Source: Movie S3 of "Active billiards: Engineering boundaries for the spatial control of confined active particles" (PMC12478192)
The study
The authors model how self-propelled particles spread inside a bounded area, given the area's shape and how the particles leave its edge. They test the model with Euglena gracilis, a light-sensitive, single-celled swimming alga about 50 µm long and 10 µm wide, using areas drawn with projected light instead of solid walls.

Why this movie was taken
It shows the first test shape, a circle of radius 630 µm. Cells swim between two coverglasses 100 µm apart. A projector casts blue light (470 nm, 0.4 µW/mm²) in the circle; outside it there is no blue pattern light. Imaging is bright-field under red light at 1x magnification. Images are background-subtracted and inverted, so cells look white on dark. The blue disc is a fluorescence image of the light pattern blended in; it is not a signal from the cells. Single panel, played at 8x real speed; no clock or scale bar is visible in the frames supplied, and many video frames are repeats.

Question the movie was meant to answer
How do the cells move inside the lit circle and at its edge, and how are they distributed across it over time?

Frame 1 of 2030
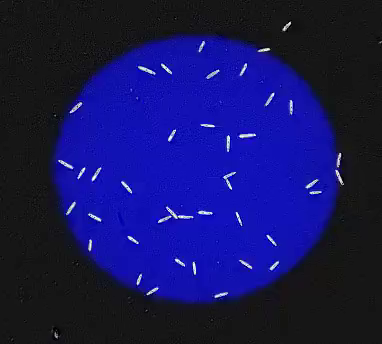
The system is a population of *Euglena gracilis* held in a pool of light with no wall around it. From other work, each cell pulls itself forward with one emergent anterior flagellum while rolling about its long axis, so it swims along a narrow helix. A photoreceptor beside the flagellar base and the shading eyespot sense light during each roll. In weak light, a sudden drop in intensity typically triggers a step-down photophobic response: the flagellar beat changes, and the cell turns sharply before swimming on. The rim should therefore act as a behavioural boundary that cells may cross briefly before turning back. The experiment asks how such turns, combined with fairly straight runs, set where cells spend their time.

About 40 cells are visible, nearly all in the light or at its rim. They are slender and straight, the form of swimming cells rather than rounded, stressed ones. Their long axes point in many directions, and they occupy both centre and periphery unevenly, with no obvious ring at the edge. Several straddle the rim, and one lies clearly outside. Touching or crossing cells may be passing at different depths in the 100 µm gap. One frame cannot show headings or whether the light has already gathered these cells.

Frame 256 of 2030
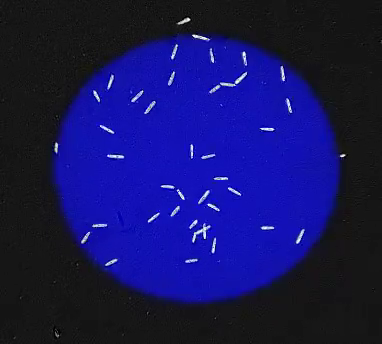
The swimmers keep remixing inside the light, while their number there stays roughly steady. About 40 cells are visible again, nearly all within or touching the disc, yet their arrangement is entirely new. Groups formed first by the lower-right rim, later by the upper-left rim, and now below the centre, with the lower edge almost empty; each rim group dispersed. This fits independent runs whose paths briefly coincide better than lasting attraction or a fixed brighter spot, and no persistent edge ring has appeared.

Most cells outside lie within a body length or two of the rim, as expected if they overshoot into darkness before turning back, with the step-down response as the probable cause. The boundary is open, however, and a few cells are exchanged across it. The swimmer that began outside the upper-right rim skirts the light without entering and swims out of view. Another comes straight in from the lower right, appears to cross the whole pool, and leaves past the left rim with no effective turn. A third has swum down from beyond the top and now lies about two body lengths from the edge. Steady numbers therefore combine many returns with a slow exchange, and not every cell that meets the light drop turns back.

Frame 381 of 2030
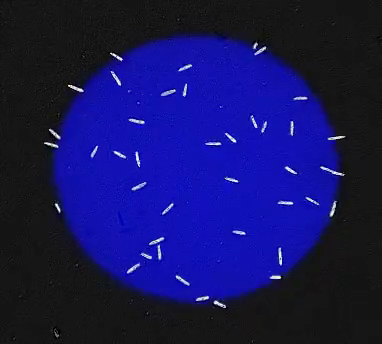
The light boundary keeps catching and returning cells: the crowd below the centre has dispersed, and about a dozen of the roughly 40 cells now straddle the rim or lie just beyond it. Edge occupancy is not a one-way build-up. It fell to only a few cells mid-interval and then rose, so waves of arrivals probably alternate with departures.

The outsider above the top rim re-enters early on. After that, the cells outside stay within two body lengths of the light, most within one, and none is seen swimming away. With steady numbers, this makes brief overshoot and return the main process here. Several edge cells, especially on the left and upper-left, point steeply across the boundary while others lie along it, consistent with different stages of crossing and turning.

How cells leave the edge should set their distribution: steep departures send straight runs through the centre, while shallow ones give short chords near the rim. The sparser centre now is a single snapshot, not yet evidence of depletion.

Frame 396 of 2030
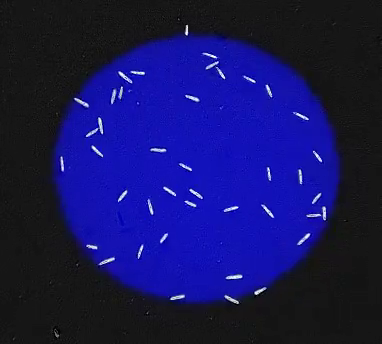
Individual cells can now be followed leaving and re-entering the light, which makes overshoot and return the main explanation for the steady count of about 40. At the bottom rim, one swimmer drifted just outside while pointing outward. It swung through a large angle, looking shortened mid-turn as if tilting in depth, then came back along the edge. On the lower right, another crossed outward, swung round outside and re-entered. The left-hand outside pair also came back in, so edge occupancy has roughly halved.

Such turns fit a step-down response. In knockdown studies the blue-light sensor PAC is needed for the step-up response but not the step-down one, so a different receptor probably acts here.

Departure angles vary: the left-hand pair head inward, whereas a lower-left cell skims up the rim. Traffic continues as a straight runner reaches the bottom edge and another cell overshoots at the top. Its return is not yet visible.

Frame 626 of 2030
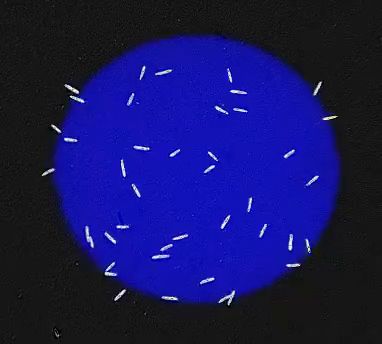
The rim keeps feeding cells back into the interior in loose, short-lived bursts. Swimmers gathered along the lower-right rim, then that edge emptied while a dozen or more occupied the light just inside it. That crowd dispersed, the left and upper-left rim filled, and cells later concentrated at lower left. These shifts suggest returns after similar edge delays, rather than attraction.

The pool also gains a newcomer. One cell swims straight down from far beyond the upper-left rim, enters the light without a visible turn and runs down the left side, apparently as far as the lower-left edge. Entering means a rise in light rather than a drop, so the lack of a turn fits a step-down trigger.

Near the lower-left rim, two bodies that moved side by side turn end-on and then open into a slender V that almost stops travelling, while free neighbours swim past. They are probably attached to each other.

About 40 cells remain, with roughly a dozen at or just beyond the rim, so confinement holds. Interior cells still cross the centre, and no lasting ring has formed, consistent with a mixture of steep and shallow departures.

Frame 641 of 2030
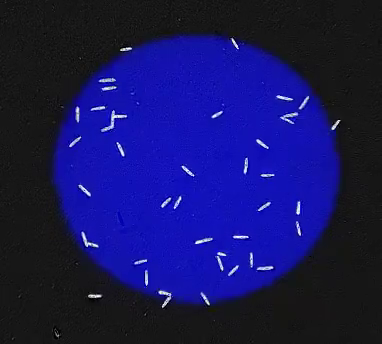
The edge response mostly sends cells back, but it does not aim them. At the lower-left rim, one cell slipped outside, swung round and ran back up into the light. Its neighbour, already outside, also turned through a large angle, then swam away nearly straight and is now one to two body lengths from the light. A step-down turn is triggered by the drop in intensity, so a cell that ends it facing the dark probably has little cue to correct itself. This is the first outward run after a turn that can be followed; whether it becomes a true escape is not yet visible.

Returns still dominate. The left and upper-left rim cells have re-entered, forming a loose group just inside, and the farthest left one clearly turned outside before heading back. Replacement arrivals come from straight runs: one interior cell crossed the right rim, while another reached the top and has begun to tilt. About 40 cells remain, so any leak is small or balanced.

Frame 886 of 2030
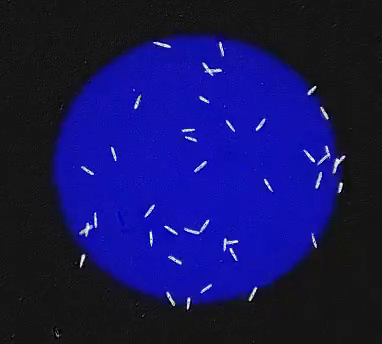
The pool of light leaks slightly, but returns at the rim still far outnumber losses. The cell that ran outward at lower left keeps a nearly straight course away from the light and leaves the field about nine body lengths out, so it is a true escape. Away from the light edge, a cell probably gets no new intensity step to trigger another turn, so an outward heading persists. A different swimmer then enters the field from below, runs past beneath the light and leaves at lower right without ever reaching the rim.

At lower left, just inside the light, the two attached-looking bodies stay within one to two body lengths of the same place throughout. Their angle changes from an open V to overlapping rods to a cross, while neighbours swim through. Together they make little headway, as expected if two swimmers pull on each other or one is stuck to the glass.

About 40 cells remain. Elsewhere, the right half filled, thinned and refilled, and several cells now crowd the right rim, which had been nearly empty mid-interval. With the centre still occupied, this looks like another passing burst, not a ring.

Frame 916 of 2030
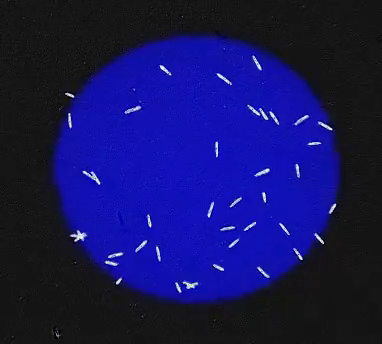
The right-rim burst dissolves as its cells turn and swim back into the light, so edge crowding again clears by return. Two neighbours from that crowd run nearly straight and parallel toward the lower left. Others show how the departure angle sets what comes next. A swimmer at the lower-right rim heads steeply inward and penetrates deep into the light, whereas one leaving the bottom edge cuts a short chord, soon meets the lower-right rim and has begun turning again. Another leaves the right rim so shallowly that it skims down just inside it.

At the lower-left rim, the crossed pair still barely travels while its neighbours cover several body lengths. It is the same unit that has lingered here since it opened, so its two bodies are probably attached to each other, and perhaps to the glass. A third cell runs straight in and overlaps it to form a star.

About 40 cells remain, with none far outside. The area left of centre has thinned, but whether that lasts cannot yet be judged.

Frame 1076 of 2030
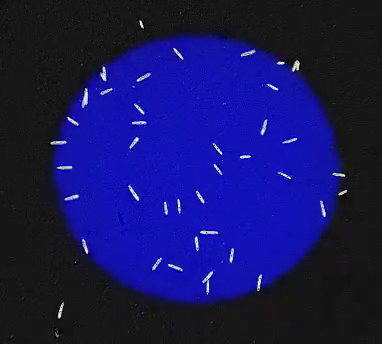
The swimmers redistribute through the whole pool again without settling anywhere, as expected if rim turns feed straight runs that soon lose any shared timing. Cells concentrated in the lower half, then the lower right, then at and just below the centre. Now several line the left and upper-left rim, many pointing steeply across it, while the lower-right edge is almost clear. The thinned area left of centre has refilled, so it was another passing gap.

The crossed pair finally sets off from the lower-left rim. It keeps its X form as it rolls up the left side at roughly 60% of the speed of free cells, then halts at the upper-left rim and turns there almost on the spot. Moving as one unit shows the bodies are joined to each other, not merely stuck to the glass. A second, narrower pair swims up inside the right rim.

About 40 cells remain. One newcomer entered from below. A cell one to two body lengths above the top-left rim has stayed there for some forty frames, shortening and changing tilt, so it is probably reorienting. A lone swimmer four to five body lengths beyond the lower-left rim is heading toward the light. Confinement therefore remains strong, though not sealed.

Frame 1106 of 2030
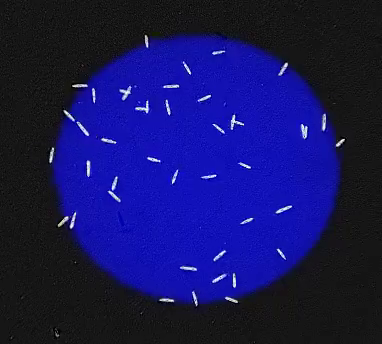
The pool recovers both outlying swimmers, so distance in the dark does not by itself mean loss. The lower-left outsider swims nearly straight up to the left rim. It reaches the rim at a glancing angle rather than heading for the middle of the light, so a chance heading could explain its return without steering from afar. It was inbound, so it was either a newcomer or an earlier escapee coming back.

The cell above the top-left rim barely travels at first, shortening and changing tilt. It then swims down to the edge, which supports the idea that it lingered while reorienting. At the bottom, one cell overshoots and another, probably the same one, skims leftward along the rim.

Left and upper-left rim cells run inward. The slow X-shaped pair goes with them, briefly hidden in a larger star as others pass over it, and comes out still crossed. On the right, a close V-shaped pair turns at the upper-right rim and travels down inside it with its joined tip leading. That is the reverse of what late division should give, because *Euglena* splits from the front and the daughters stay joined at the rear. Attachment near the front ends is more likely. About 40 cells remain, none far outside.

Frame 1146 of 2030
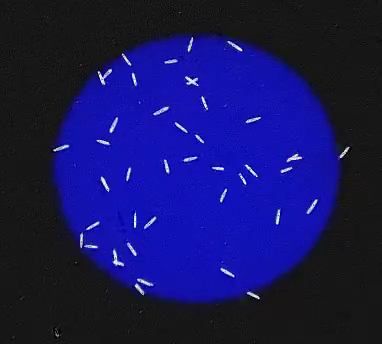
The close pair on the right makes a whole edge turn together. It swims joined end first to the right rim, swings round at the edge and heads inward while still overlapping. That favours physical attachment over chance co-swimming. Late lengthwise division fits less well, because dividing *Euglena* lose their emergent flagella and stop swimming until new ones grow (PMC8537169), whereas this pair moves at only slightly less than free speed. A traveller in the opposite direction crosses it on re-entry, and no shared cell body is resolved.

Two upper-right rim cells show how departure angle shapes coverage. One runs nearly straight leftward, deep into the upper interior, while the other hugs the inside of the rim for about a sixth of the circumference. The second path curves more than a straight chord, so repeated small corrections at the fading light edge may be steering it.

Two neighbours overshoot at the top left and return. A bottom-edge cell shortens almost to a dot, as if tilting steeply in depth during its turn. Swimmers from the left side and bottom rim now crowd the lower left, while the lower right thins. About 40 cells remain, with none far outside.

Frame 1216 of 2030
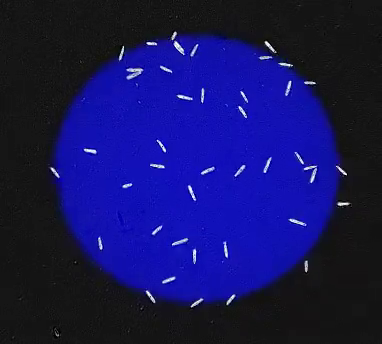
The lower-left crowd breaks up into runs back across the pool. Several cells appear to sweep through the lower interior and meet others coming in from the right rim, so about ten briefly occupy the lower-right interior. The streams then pass through one another, consistent with independent runs rather than attraction. About a dozen swimmers now touch or overshoot the rim, and the previously empty upper-right edge holds several. The centre thinned mid-interval but has refilled, so there is still no lasting depletion or ring.

Two joined units behave differently. The narrow pair from the right runs nearly straight to the upper rim, still together after more than half the pool's width, so it is physically attached. The slower X-shaped pair reaches the top rim, opens into a wide V and then seems to come apart into two separate bodies of ordinary length. A bond that holds for so long and then releases could be adhesion or the last stage of division; its crossing at mid-body fits adhesion better.

One lower-right cell crosses out, then barely advances while shortening and swinging to a new angle about a body length into the dark. It is probably reorienting; its return is not yet visible. About 40 cells remain.

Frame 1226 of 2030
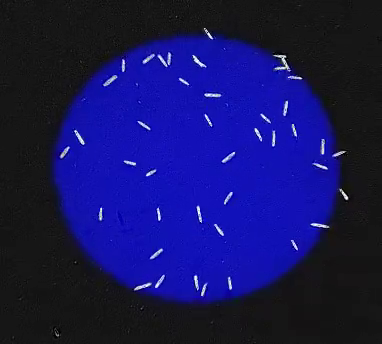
The rim turns its latest arrivals around within this short interval, and edge occupancy falls from about a dozen to roughly half that. The lower-right cell that was reorienting in the dark swims back in, completing its return. Three bottom-edge cells and one on the left also re-enter; two of these swing through a large angle. The outsider on the right barely advances while it shortens and then lengthens at a new angle, so turning briefly costs it forward progress.

Replacements keep coming: one cell overshoots at the top and another crosses the right rim, leaving behind the neighbour it overlapped, which heads up inside the edge. That separation fits chance crossing. By contrast, the probable attached pair moves inward from the top, still overlapping.

Opposing streams briefly meet in the upper-right interior. One left-side cell bends by about 50° while still inside the light, so not every turn needs a rim crossing; spontaneous steering is a likely cause. About 40 cells remain.

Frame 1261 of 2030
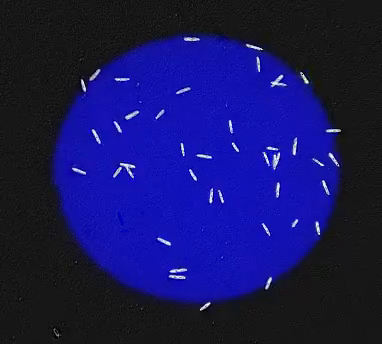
The edge turn sends one cell straight through the interior and another along the rim. The cell that had overshot at the top re-enters and runs nearly straight almost to the centre, completing a return that was still pending. Another turns more than once at the upper-left rim, then makes slow progress along the top edge. A left-side swimmer crosses outward and comes back almost along its own track, a near reversal. Both outsiders on the right also appear to re-enter, one passing up just inside the rim.

Streams meet in the upper-right interior, then disperse within the interval, again favouring independent runs. Several cells now lie right of centre, while the lower left is nearly empty. The attached pair is among the former: it has swum down from the top as one unit, joined end first, and is now being crossed by other cells.

About 40 cells remain, with one turning just below the bottom rim. A single swimmer clipped the far lower-left corner of the field, about nine body lengths from the light, and left at once. It was passing by, so it says nothing about loss from the pool.

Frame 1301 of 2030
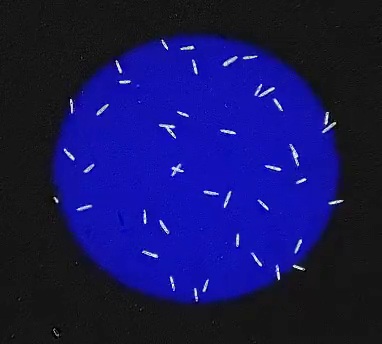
The rim again returns its cells, and two overshoots on the right show steep re-entry. One swimmer crosses into the dark, swings round about a body length out, and heads almost straight inward; a second crosses farther up and re-enters on a similarly steep path. The cell left turning below the bottom rim also completes its return, running up and left into the recently empty lower-left area. A later bottom-edge overshooter is already back at the rim. By contrast, the slow top-edge cell appears to follow a shallow path down inside the upper-right rim, so departures remain mixed.

On the left, one cell stays just outside while neighbours move on, and now looks shortened, probably tilting as it reorients.

The group right of centre disperses. From it a compact unit, probably the attached pair, drifts toward the lower-right rim more slowly than free cells. It changes from a three-armed tangle to an X and then an L, and finally parts into two ordinary-length swimmers that move away separately. The bond was therefore temporary, which fits releasing adhesion, although the end of a late division cannot be excluded. About 40 cells remain across centre and periphery, with no swimmer far outside and no lasting edge ring.

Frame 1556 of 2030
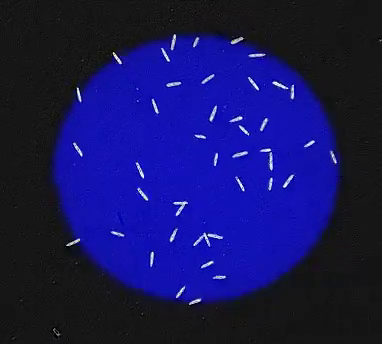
The population sloshes across the pool: cells massed in the upper left, then in the lower left as well, and later crowded the lower-right periphery. From there many probably turned inward, because the lower-right rim is now empty while about a dozen swimmers occupy the interior right of centre. Much of that area was nearly vacant mid-interval. Rim turns followed by fairly straight runs could produce this shift without attraction, although cells travel too far between samples to trace who moved where. Star- and V-shaped overlaps formed and vanished along the way, again like passing at different depths.

Cells seen outside stayed within about a body length or two of the light, so no escape was caught. The shortened left-hand swimmer is no longer in the dark and probably returned, though its turn was not followed.

About 40 cells remain, with roughly eight at the rim. The sparse left side and empty lower right are probably temporary, since earlier gaps refilled, and no lasting ring has formed.

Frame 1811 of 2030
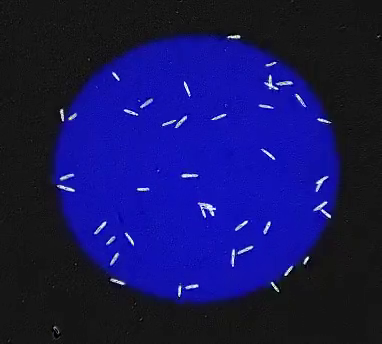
The pool fills its own gaps, as expected if edge turns keep sending straight swimmers off in varied directions. The crowd right of centre spread toward the right periphery, cells later massed left of centre while the top nearly emptied, and then a fresh group formed along the right rim. The left side and lower right, both sparse at the start, are now repopulated, so neither was a lasting depletion. Three swimmers sit just outside the lower-right rim, probably overshooting in a partly shared wave of arrivals.

A compact two-body unit can be followed from above the centre to the left, down to the lower left and back below the centre. It appears in turn as an X, a Y and a short thick rod, as a crossed pair would while rolling, and it travels more slowly than single cells. Its bodies are probably attached; crossing at mid-body fits adhesion better than late lengthwise division.

The light also recruits a newcomer. It swims straight in from about six body lengths beyond the lower right, appears to cross to the left rim, overshoots by about a body length, turns and comes back. Slightly more than 40 cells are present, and confinement holds without a persistent ring.

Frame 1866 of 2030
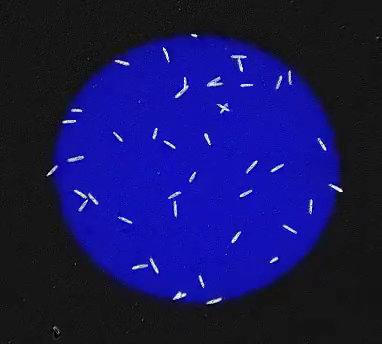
Edge turns again clear the right-hand group. The three lower-right outsiders are back in the light early in the interval, consistent with overshoot and return. At upper right, another cell pauses about a body length into the dark while its angle changes, then reaches the rim. Two parallel swimmers later arrive together at that edge and turn back almost in step, as expected if similar paths meet the light drop simultaneously. Cells then concentrate in the upper interior, leaving few at the rim.

The compact unit drifts from just below the centre to the bottom rim. It remains together while its outline changes through X-, Y- and dot-like forms, as one rigid cross would when it rolls and tilts, and free neighbours go farther. Two flagella pulling in different directions could slow it. Adhesion is the likelier bond, because late division would join the bodies at their rear ends rather than across the middle. The earlier pairs had already come apart, so this is probably a new pairing.

About 40 cells remain, with none far outside.

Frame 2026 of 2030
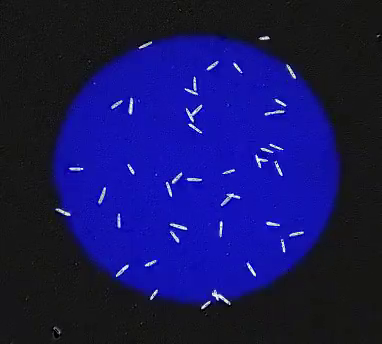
The light pool ends this record much as it began, with just over 40 dispersed swimmers, because rim turns keep converting outward runs into new crossings. Cells at the upper rim gave way to a crowd in the upper interior, then to concentrations at lower left and below the centre, while the lower-right interior emptied and has since refilled. Three swimmers overshot together at lower right and are gone from the dark, so they probably re-entered. A lower-left outsider also drew back to the rim.

Another newcomer entered from far below the lower-left rim. It appears to run almost straight through the centre to the upper-right rim, where it has overshot by about a body length and now hardly advances while it reorients. A cell arriving from outside thus responds at the far rim like the residents.

The compact X- or Y-like unit left the bottom rim, stalled about three body lengths inside it for some sixty frames, then drifted back and is now overlapped by neighbours. A complete halt suggests contact with the glass as well as attachment between the two bodies.

About nine cells now touch or overshoot the rim, and the centre remains occupied. No lasting ring developed, although a subtle edge excess would show only in positions averaged over time.

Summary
A light drop at the rim confines *Euglena* without a wall. Cells make fairly straight runs through uniform light, overshoot into darkness, turn and usually re-enter. The probable cause is the step-down photophobic response: a fall in weak light switches the flagellum from its swimming beat to its turning beat (PMC11588070). Neither signalling nor flagella are visible here.

The swimmers were already gathered at frame 1, so the main recruitment was not seen; the same paper's checkerboard movie shows evenly spread cells leaving dark squares. Here the mean count rose slightly, from about 41 early to about 44 late. Most rim visits ended in return, with the cell's centre usually less than a body length outside. Exchange was slow: at least five swimmers came in from far outside (for example frames 533–561, 1061–1106, 1621–1649 and 1905–1929). One appeared to cross the pool and leave by frame 225, and another left after a turn at lower left (frames 617–685). Crowds formed and dispersed repeatedly. Only frame numbers are available, so real durations cannot be given; a free cell advances about one body length every four frames.

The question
The movie answers it well. Motion: near-straight interior runs, brief overshoot, reorientation and return. Across about 350 followed rim visits, departure angles ranged from perpendicular to grazing, with a median about 33° from the perpendicular. They were almost unrelated to arrival angle (correlation 0.09), so the turn largely erases the incoming direction.

Distribution: averaged over the movie, cell density is the same from the centre to 95% of the radius within a few per cent. The last half body length inside the rim holds about 20% more per area, and density falls steeply just outside. About 8% of cell centres lie outside the nominal radius at any moment. The momentary crowds and gaps (frames 1, 641, 1106, 1556 and 2026) average out. A nearly flat interior is what departures close to a cosine law should give in a circle, and the measured angles come close to that, with slightly more grazing departures. Tracks are lost at some crossings, so the angle statistics are approximate.

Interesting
1. Not every cell obeys the rim. One newcomer seemed to cross the whole pool and swim out unchecked (frames 97–225), and another cell turned outside but finished facing darkness and left (frames 617–685). Cells may differ in light sensitivity, or the light drop may trigger a turn without specifying direction. The departures are clear; the mechanism is open, and identity through crossings is probable rather than certain. Following individuals through repeated rim meetings, with brief light pulses given to outbound cells, would test it.

2. Pairs of cells stay joined and later part. An X-shaped pair lingered at lower left (frames 609–937), moved to the top and seems to have separated about frame 1193; a narrow V-shaped pair swam joined end first (frames 1025–1261) and probably parted by frame 1297; a third persisted from about 1669 to near the end. Adhesion or entangled flagella fits better than late division, because dividing *Euglena* lose their emergent flagella and stop swimming (PMC8537169) and should stay joined at the rear. Confidence in attachment is high, in its cause moderate. High-magnification imaging of flagella and nuclei would test it.

3. One cell curved along the inside of the rim (frames 1106–1146). Repeated small responses to the fading edge might steer it, and such paths could contribute to the small edge excess, but natural path curvature could do the same; confidence is low. Comparing curvature near and far from the rim, at several edge widths, would separate these.

